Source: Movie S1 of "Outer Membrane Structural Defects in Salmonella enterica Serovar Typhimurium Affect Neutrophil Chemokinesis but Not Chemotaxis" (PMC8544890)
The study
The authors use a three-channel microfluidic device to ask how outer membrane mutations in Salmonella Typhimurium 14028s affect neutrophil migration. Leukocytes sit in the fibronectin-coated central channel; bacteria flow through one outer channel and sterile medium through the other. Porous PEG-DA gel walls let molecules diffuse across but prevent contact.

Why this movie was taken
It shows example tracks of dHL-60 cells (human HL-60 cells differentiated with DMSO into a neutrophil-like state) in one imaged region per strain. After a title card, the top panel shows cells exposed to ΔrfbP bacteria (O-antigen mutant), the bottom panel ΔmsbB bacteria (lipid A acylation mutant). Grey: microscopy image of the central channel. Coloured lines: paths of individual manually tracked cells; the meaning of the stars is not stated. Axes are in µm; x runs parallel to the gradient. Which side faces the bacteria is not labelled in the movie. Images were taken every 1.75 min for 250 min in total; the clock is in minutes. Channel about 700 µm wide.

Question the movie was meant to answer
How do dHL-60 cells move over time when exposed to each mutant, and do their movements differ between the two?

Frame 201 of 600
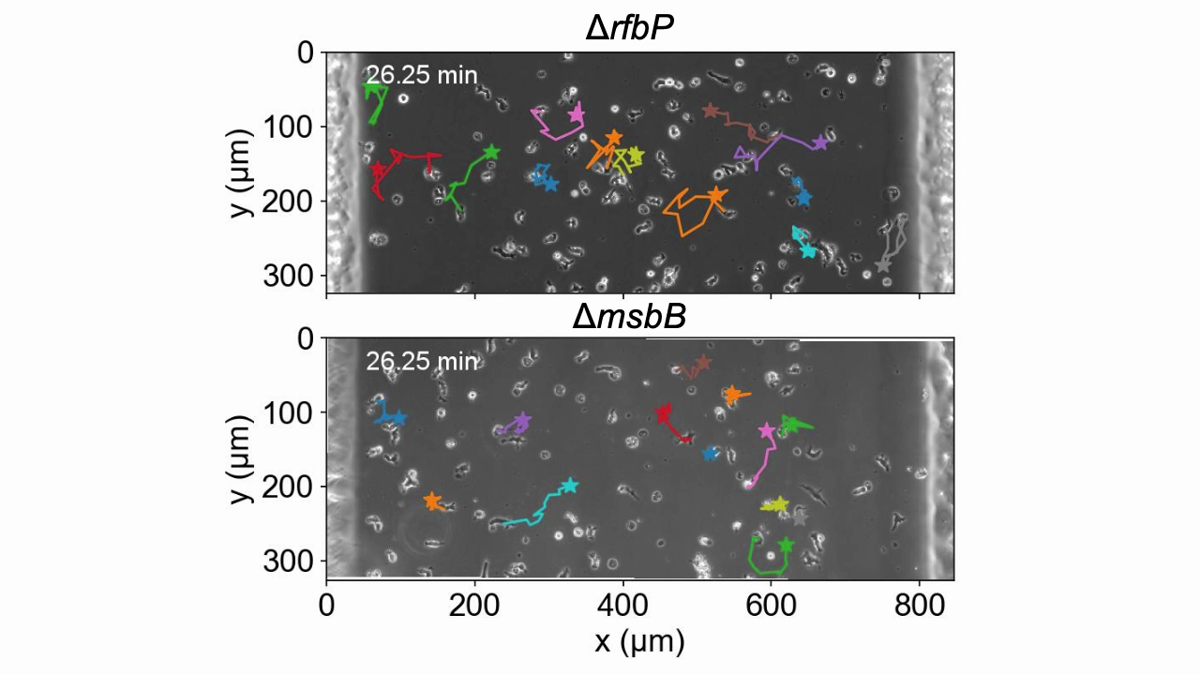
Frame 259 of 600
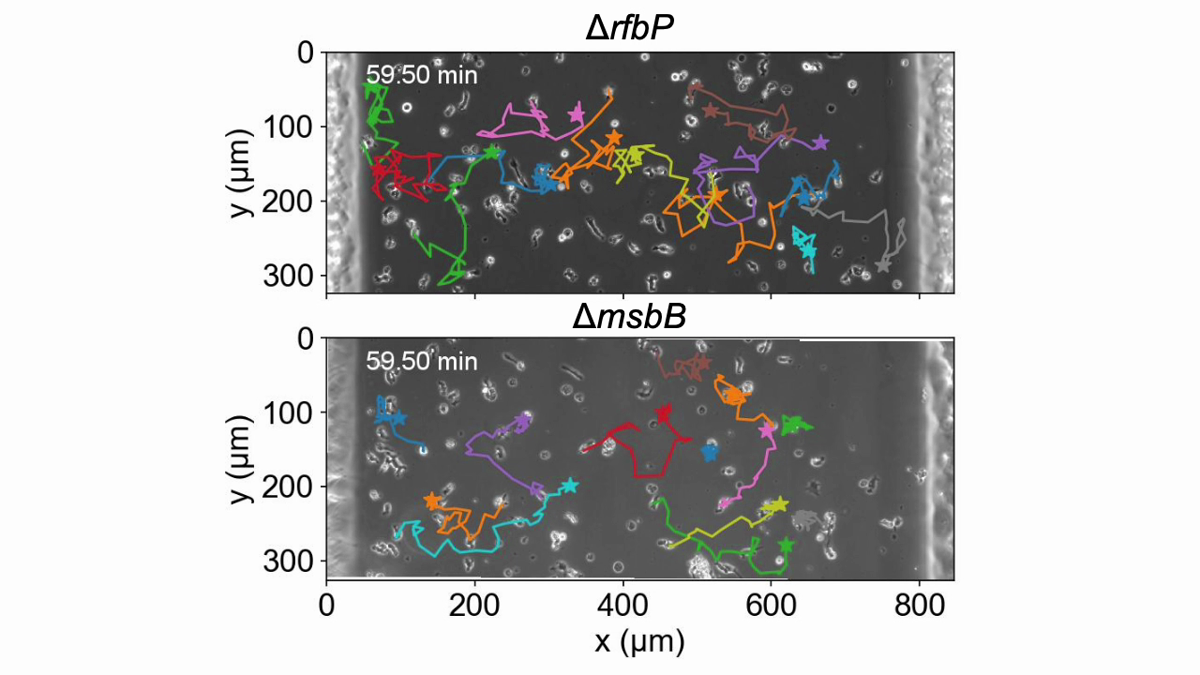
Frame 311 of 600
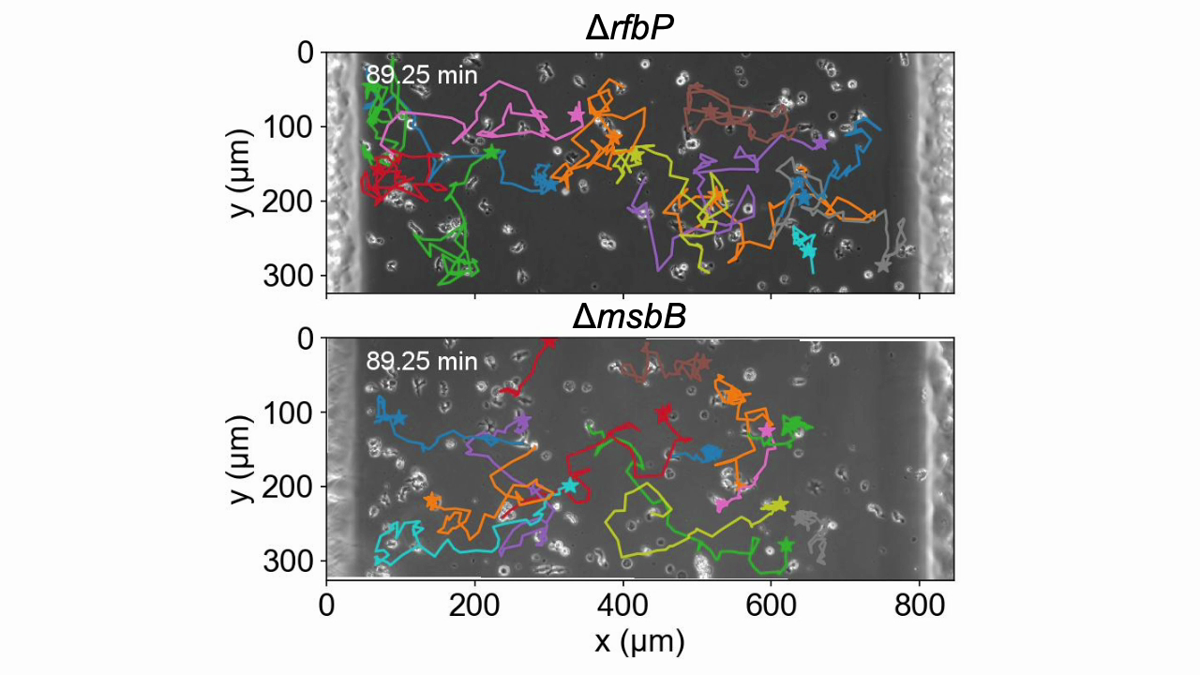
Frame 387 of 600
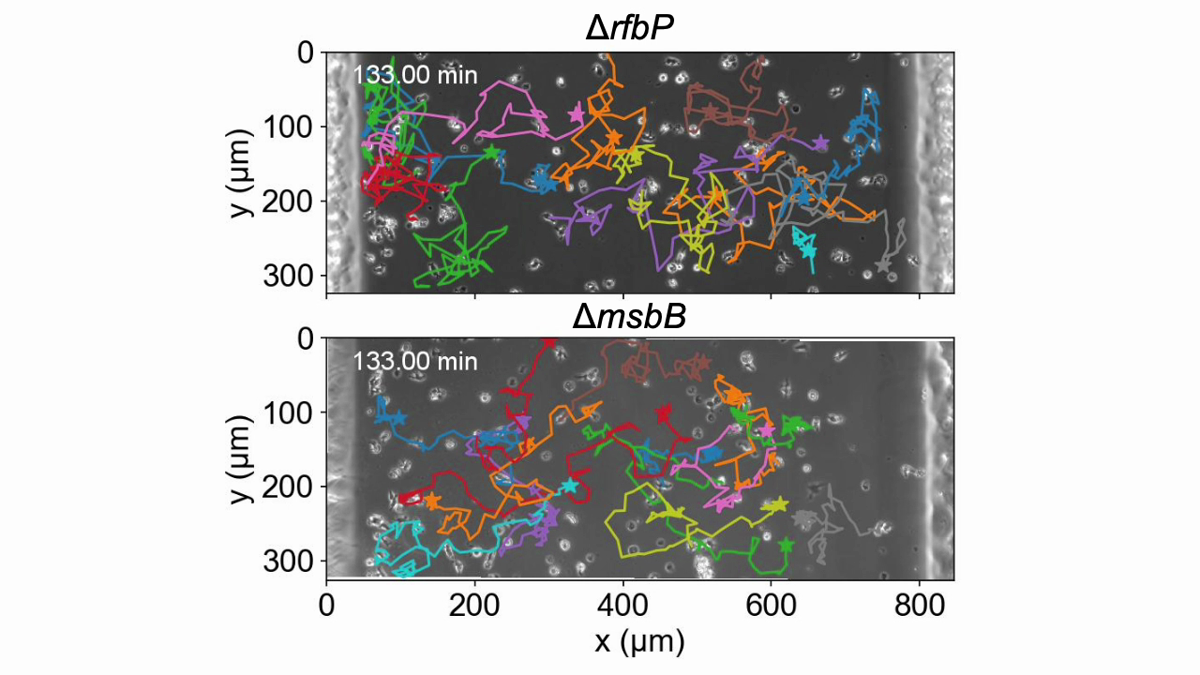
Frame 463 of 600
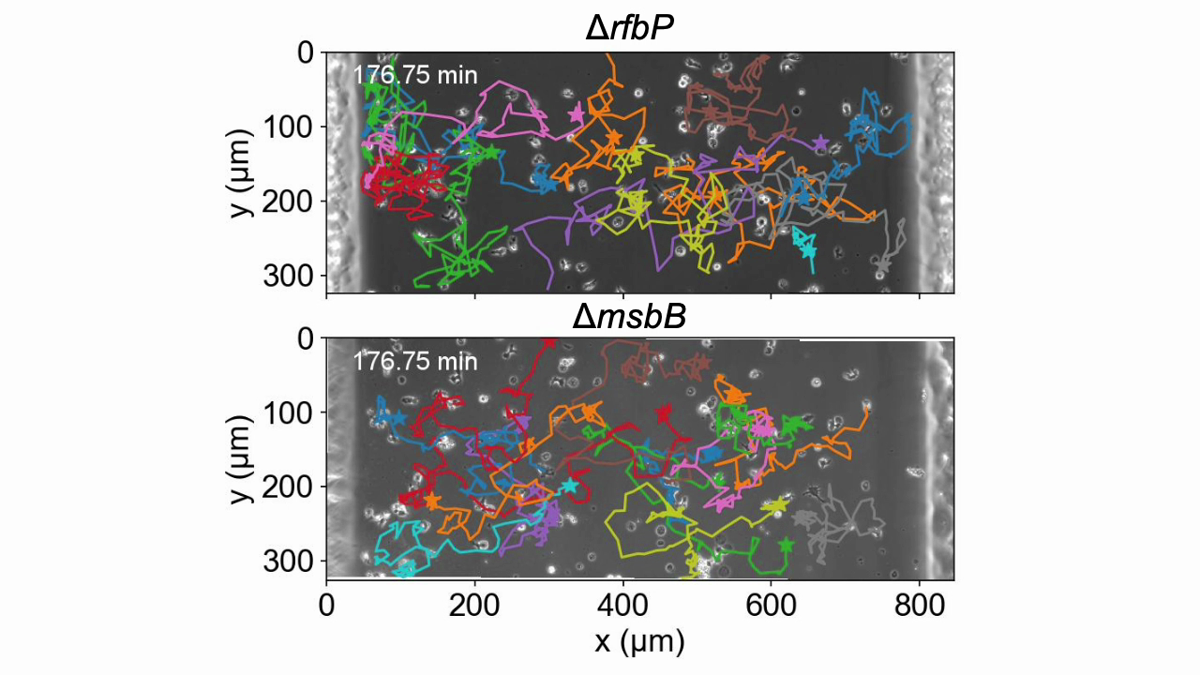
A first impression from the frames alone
One cell alternates repeatedly between dense local search and long runs. Seen: this cell tangles near its start until about 42 min, runs roughly 150 µm, tangles again, moves back and builds another long-lasting tangle, then breaks out after about 224 min and ends about 170 µm away. Other cells facing each mutant show single switches of this kind. Inference: one cell returning to both modes argues against fixed fast and slow subpopulations and for a two-state motility programme, probably competing fronts versus one stable Rac-driven front. Search bouts can last an hour or more, far longer than the few minutes usually expected for front lifetime, so a slower variable such as adhesion, myosin activity or receptor adaptation may set the switch.

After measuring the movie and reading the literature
One cell's tangles and runs resemble chance wandering
One neutrophil-like cell's drawn path really does look like knots joined by runs, but a simple one-mode random walk built from that cell's own steps makes similar shapes, so this track does not show a two-mode movement programme, although mild switching cannot be excluded.

The question is whether one neutrophil-like cell facing the O-antigen mutant changes between two ways of moving, or only looks as if it does because its path is drawn as one growing line. Raw coordinates, a bacteria-free set and Rac or myosin reporters are unavailable, so cause is untested.

The path is as described, in 1 of 1 cell. I recovered the olive line's tip at each 1.75 min update. The cell tangles for 35 min, moves 133 µm net by 58 min, tangles to 114 min, moves back 68 µm, tangles for about 98 min, then leaves and ends about 168 µm from its position at 224 min. It does not stop in the tangles: visible steps average 8-11 µm/min there and 9-13 in the main runs. The second tangle is as persistent from step to step as the first run.

A weakly persistent walker makes such shapes by chance. Shuffling this cell's own steps and turns gave the same spread, straightness, dwell and apparent switches (13 observed, null median 11). Turn clustering, the most sensitive test, was absent (p 0.38-0.41); it detects simulated switching in 72-100% of trials at medium to very strong contrast, 32% at weak. A two-state model was not preferred, but it detects medium contrast only 20% of the time. So strong switching is disfavoured and mild switching stays open.

Three results lean the other way. The cell stays within 60 µm for 112 min, p 0.016 against a plain simulated walk, 0.036 with the movie's occlusion, and 0.064 with the slowing plotted in Fig. 2A; smaller radii give 0.22 and 0.44. Its tightest 56-step spread gives similar p values. Across 8 readable tracks, turn clustering is nominal in 2, both ΔmsbB; none passes correction, yet pooled p is 0.014, or 0.045 with the drawing simulated. Those 2 have about 35% unreadable steps.

The third tangle is also the most obscured stretch, so an identity swap cannot be excluded. A round cell nearby settles only after that tangle begins.

The mechanism therefore has nothing established to explain, and one cell cannot rule out fixed subpopulations. The paper treats migration as a random or biased random walk and plots similar tangled tracks in Fig. 1C; Fig. 2, 3, 4 and 6 and Tables S1-S2 show averages, persistence or strain lists, with no switching analysis. Switching modes with hour-scale lifetimes are published for dendritic cells.

Verdict: the picture is real; the two-state reading is not supported.

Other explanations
1. A two-state motility programme in this cell, about 12%. For: the shape, the long last dwell, and pooled turn clustering across 8 tracks. Against: the olive track itself shows none (p 0.38-0.41) and the HMM does not choose two states. Mild switching is poorly tested.
2. Local trapping by neighbours or debris, about 8%. For: passing cells, and a stationary round cell about 15-30 µm from the third tangle. Against: that round cell settles only around step 86, after the tangle began at step 70, and the tracked cell leaves while it is still there. Contacts were not counted against a control.
3. Identity swap in manual tracking, about 5%. For: hidden steps and passing cells in the third tangle, with 17 µm mean steps between frames. Against: the visible line tip follows one cell in the clear stretches.
4. Rac-front competition, adhesion, myosin or receptor adaptation as the switch: untestable, with no reporter or perturbation and no switch established. The paper attributes its speed decline to likely adaptation, a gradual population effect.
The argument against fixed fast and slow subpopulations also fails: one cell cannot test it, and its tangles and runs have similar speeds.

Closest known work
Nearest opened: PMC10110959 (in part). Dendritic cells switch among slow-diffusive, slow-persistent and fast-persistent modes, with hour-scale mode lifetimes altered by blebbistatin. Same as the reader's proposal; differs in cell type and in analysing many tracks. What would be left as new is such switching in dHL-60 cells facing bacterial products, which this track does not establish.
PMC2835765 (in part): mammary epithelial cells alternate directional and re-orientation phases, sampled every 30 s.
PMC7237209 (in part): T cells in vivo show speed-turning coupling, with speeds stable for one to two hours.
PMC9054779 (in part): dHL-60 cells, including on fibronectin, described by persistence time and length; same cell type, single-state description, no bacteria.
PMC7725310 (in part): neutrophil pseudopod start and stop kinetics, a first pseudopod inhibiting a second; no hour-scale state.
Not opened, search abstracts only: PMC10150694 (competing fronts in HL60), PMC4886529 (run and rest states on microlanes), PMC4491834 (time-varying random walks).

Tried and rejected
- Epochs chosen by eye differ in turning, but boundaries chosen on the outcome are not a test; shuffles and an HMM were used.
- The first rendered null lacked the other tracks' occlusion and gave p 0.016 for the 60 µm dwell; a check added occlusion, walls and the speed profile.
- Straightness variation, dwell and switch count had low power in positive controls (dwell 3%, switches 0%; straightness 77% there but 36-40% for strong and medium contrast), so their nulls carry little weight alone.
- My first report treated the HMM null as firm; its measured power is 20% at medium contrast, so that is narrowed.
- Whether the drawing itself creates turn clustering: false-positive rate 2-10% over 8 tracks (10% for msbB red), so only slightly.
- Speed autocorrelation was nominal in 4 of 8 tracks (rfbP blue and brown, msbB red and pink), olive p 0.09. It was not pursued because the paper's speed trend and hidden steps can both produce it.
- A round cell as the cause of the third tangle: it settles after the tangle starts.
- A check returned no output. Grey tracks and tracks with many unreadable steps were not tested.

